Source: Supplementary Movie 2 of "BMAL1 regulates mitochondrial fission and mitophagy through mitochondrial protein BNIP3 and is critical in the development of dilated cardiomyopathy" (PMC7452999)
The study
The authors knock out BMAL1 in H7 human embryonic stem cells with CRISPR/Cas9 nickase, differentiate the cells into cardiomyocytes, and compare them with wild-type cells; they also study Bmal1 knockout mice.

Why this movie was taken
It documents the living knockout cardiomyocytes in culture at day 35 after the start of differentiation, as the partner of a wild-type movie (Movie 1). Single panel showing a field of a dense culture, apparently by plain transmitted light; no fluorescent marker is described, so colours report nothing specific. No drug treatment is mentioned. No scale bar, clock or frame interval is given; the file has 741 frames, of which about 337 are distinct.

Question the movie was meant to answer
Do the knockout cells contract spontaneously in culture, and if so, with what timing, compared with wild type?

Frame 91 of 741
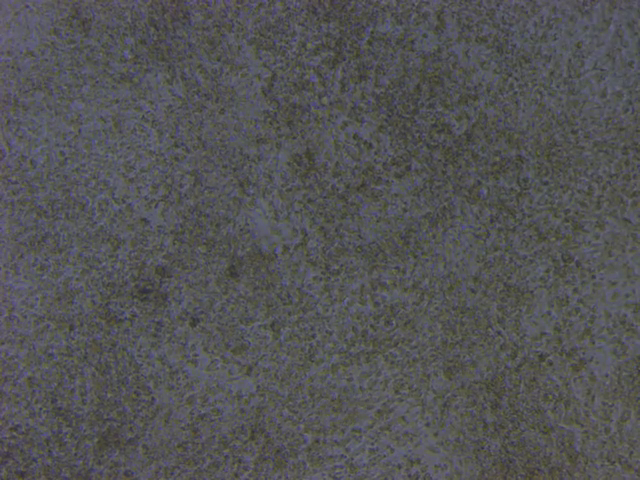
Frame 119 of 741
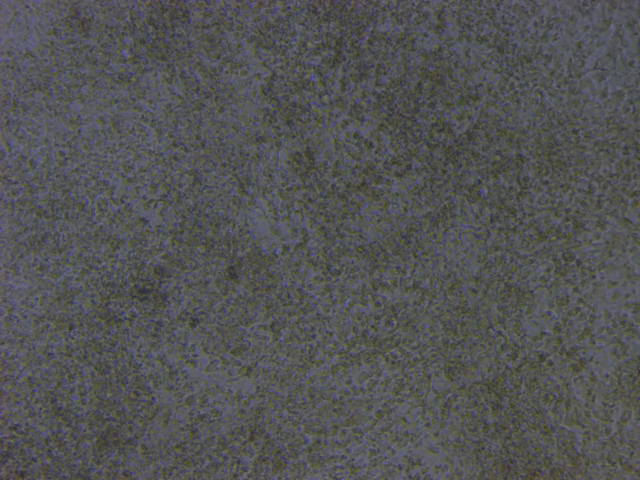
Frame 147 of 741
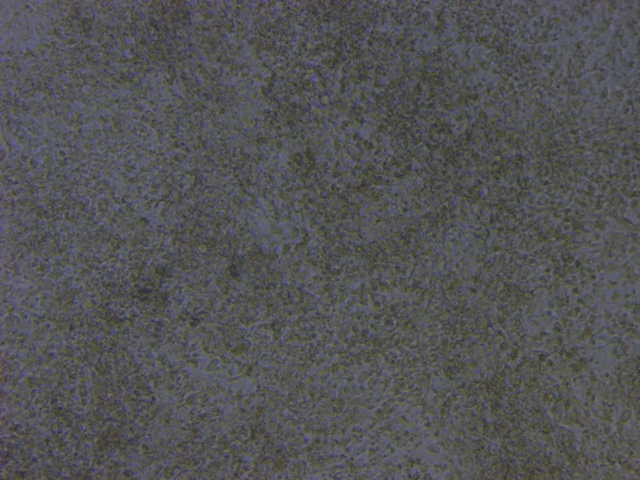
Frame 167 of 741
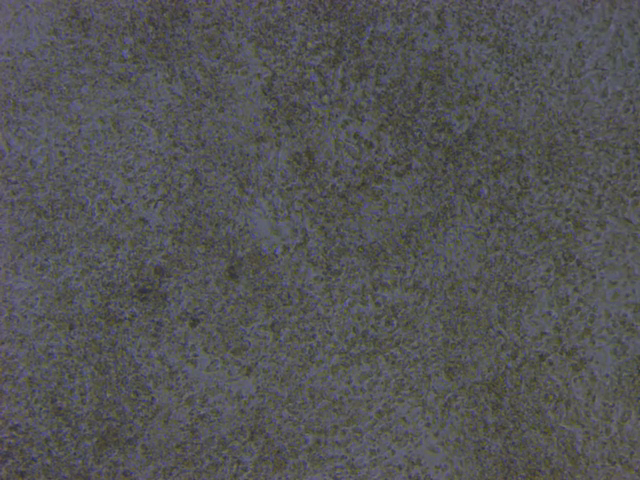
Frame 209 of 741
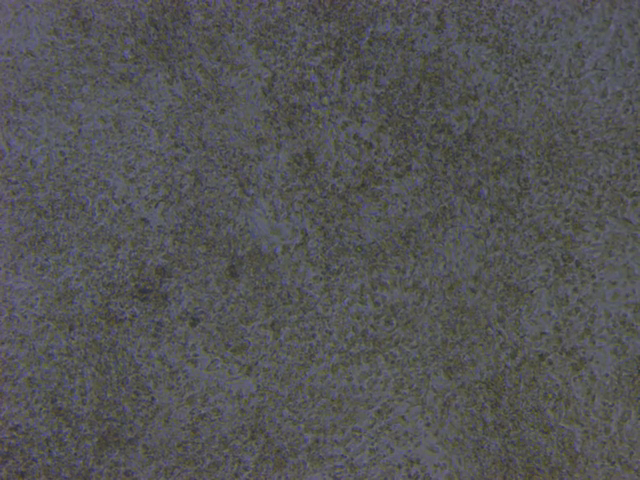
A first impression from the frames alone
Early margin pulls mark the end of runs: when the outside tissue moves 10-13 frames after a beat, the sheet usually skips and a long pause follows. From the event times in the notes, margin pulls fall into two classes. In steady runs the pull comes about 16-21 frames after the last whole-sheet peak (near 226, 253, 277, 548, 572, 596) and the sheet follows. The failed pulls (near 103, 158, 297, 434, 471, 614) come only about 10-13 frames after the peak, just as the sheet finishes recoiling. The gaps containing an early failed pull are about 55, 62, 71, 33, 73 and 70 frames. Gaps with no failed pull are mostly 22-28, with exceptions near 42 and 49. Two equally early pulls (near 41 and 686) were followed by beats, giving the two shortest gaps (about 18-20). Inference: a premature impulse outside the field, or an afterdepolarisation in that tissue, meets a sheet at the edge of recovery. It either captures the sheet early or is blocked, and a blocked impulse may reset or suppress the pacing site and cause the pause. The notes treat failed pulls and pauses mostly as separate matters; this links them. The main rival is a mechanical rebound of the margin after recoil, but a rebound should follow every full-sized beat and it was not noted after several beats inside runs. Repeated frames limit timing to about 2 frames or worse.

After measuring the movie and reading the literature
Early neighbour twitches end runs of heart-cell beats
In one film of heart cells lacking BMAL1, muscle beyond the left edge twitches before all 18 beats of the sheet, and 7 of the 8 times it twitched again too soon the sheet missed that beat, usually (5 of 7) with a long silence of the edge afterwards, although two such silences came without any missed twitch.

What could not be tested comes first: voltage, calcium, a wider field, pacing and a usable wild-type control are all missing, so what follows is a pattern of movement in one field.

The movie shows a dense sheet of beating cells. Motion tracking separates the central sheet, tissue pulling from beyond the left edge, and tissue pulling from beyond the lower right. The left tissue moves first before 18 of 18 sheet beats, by about 5 frames. In 7 of 25 pulls the sheet does not follow. The reader's list is right, with one more near frame 59.

Timing separates the two outcomes. All 16 pulls that begin at least 14.6 frames after the sheet's half-rise are followed by a beat; 7 of 8 earlier ones fail (p=0.0001 on ranks; a second tracking method agrees). Elastic rebound does not explain this, because 10 equally strong beats show no such pull. In 4 of 7 failures the edge clearly returns to baseline before contracting again; the other 3 are undecided because frames repeat or recoil overlaps. The plain reading is a second activation outside meeting a sheet that has not recovered. That is inferred.

The second half, that the block brings on the pause, is weaker. In its favour, the left tissue stays silent for 39-57 frames after 5 of 7 failed pulls, against 2 of 18 captured ones (p=0.005). Against it, those two silences had no failure: one followed the ordinary pull at 370, the other an early pull at 684 that did drive the sheet. Two failures led to a near-normal interval. A shortened source interval, 18.5 frames or less, predicts silence about as well (6 of 7 against 1 of 11, corrected p=0.006), but 6 of those 7 also failed, so shortening and block cannot be pulled apart here. What stands is that the silence belongs to the outside source. The lower-right tissue can keep beating through a pause.

The paper reports reduced, irregular beating and not this structure. Its Fig. 4C knockout trace carries 5 small deflections; the 2 soonest after a spike are not followed by one and 3 later ones are (by eye). This is modest support for a second source, though that rhythm does not pause.

Edge-origin beating, runs with pauses, and timing-dependent block between coupled sources are known. What is left is a directly visible case. Nothing can be attributed to BMAL1. Next: image voltage over a wider field and give single premature stimuli at the left.

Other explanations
1. Blocked impulse resets or suppresses the pacer and so causes the pause, the reader's view (about 30%). For: 5 of 7 failed pulls precede a left-edge silence of 39-57 frames, against 2 of 18 captured pulls. Against: those 2 (after 370 and after 684), and near-normal return after 59 and 435.
2. Echo or re-entry from sheet back to the outside tissue (about 20%; compatible with the best explanation). For: fairly constant 9-14 frame coupling. Not testable in this field.
3. One prolonged outside contraction unmasked as the sheet relaxes (about 15%). For: L is hidden during sheet shortening, and 3 of 7 cases cannot be decided. Against: clear dips in 4 of 7.
4. Mechanical rebound of the margin (about 8%). For: failed pulls start as or just after recoil ends. Against: 10 of 18 full-size beats have no positive L 8-14 frames after onset (maximum -0.14 to -0.01) with sheet peaks 0.80-0.88, against 0.77-0.89 for beats with an early pull. An eleventh (onset 86) reads negative only because repeated frames hold the display to 99; its pull appears at 101.
5. Lower-right activity suppressing the left source (about 5%). Against: no lower-right pull in the gaps 375-422 and 454-530.
6. Frame-repeat artefact (under 5% for existence). Repeats hold frames but do not create opposite motion; two tracking methods agree.

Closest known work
- PMC12900431 (opened in passages), nearest opened: phase resetting of hiPSC-cardiomyocyte spheroids and modulated parasystole with beats blocked in the refractory period. Same: two coupled sources, timing decides capture. Differs: optogenetic pacing, patient recordings and models. Left as new: an unpaced sheet whose neighbour can be seen contracting, with the failed activation at the end of most runs.
- PMC9541716 (opened in passages): murine cultures on electrode arrays; activity starts from the edge, origin switches, runs of short intervals and long pauses. Differs: no failed-edge-activation rule in the passages read.
- PMC4452796 (opened in passages): rat monolayers with pauses between bursts of faster beats. Differs: no timing rule in the passages read.
- PMC21500 (Bub 1998, bursting rotors; could not be opened), known here only from the citation; a likely precedent for burst-pause behaviour, untested.
- PMC8178324 (abstract only): synchronised intervals in cardiomyocyte clusters.

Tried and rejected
- Rebound after every beat: 10 of 18 full-size beats lack it.
- Failed pull as sole cause of silence: weakened by 2 silences without one and 2 failed pulls without silence.
- Separating short interval from block as the predictor: not possible, 6 of 7 short intervals end in failure.
- Longer lead for early captured pulls: not significant.
- Lower-right territory as cause: absent from two pauses.
- Wild-type comparison: about 4 frames per beat, too coarse.
- Mean brightness as a beat signal: noisy, dropped.
- A check returned no output; rerun as a check.

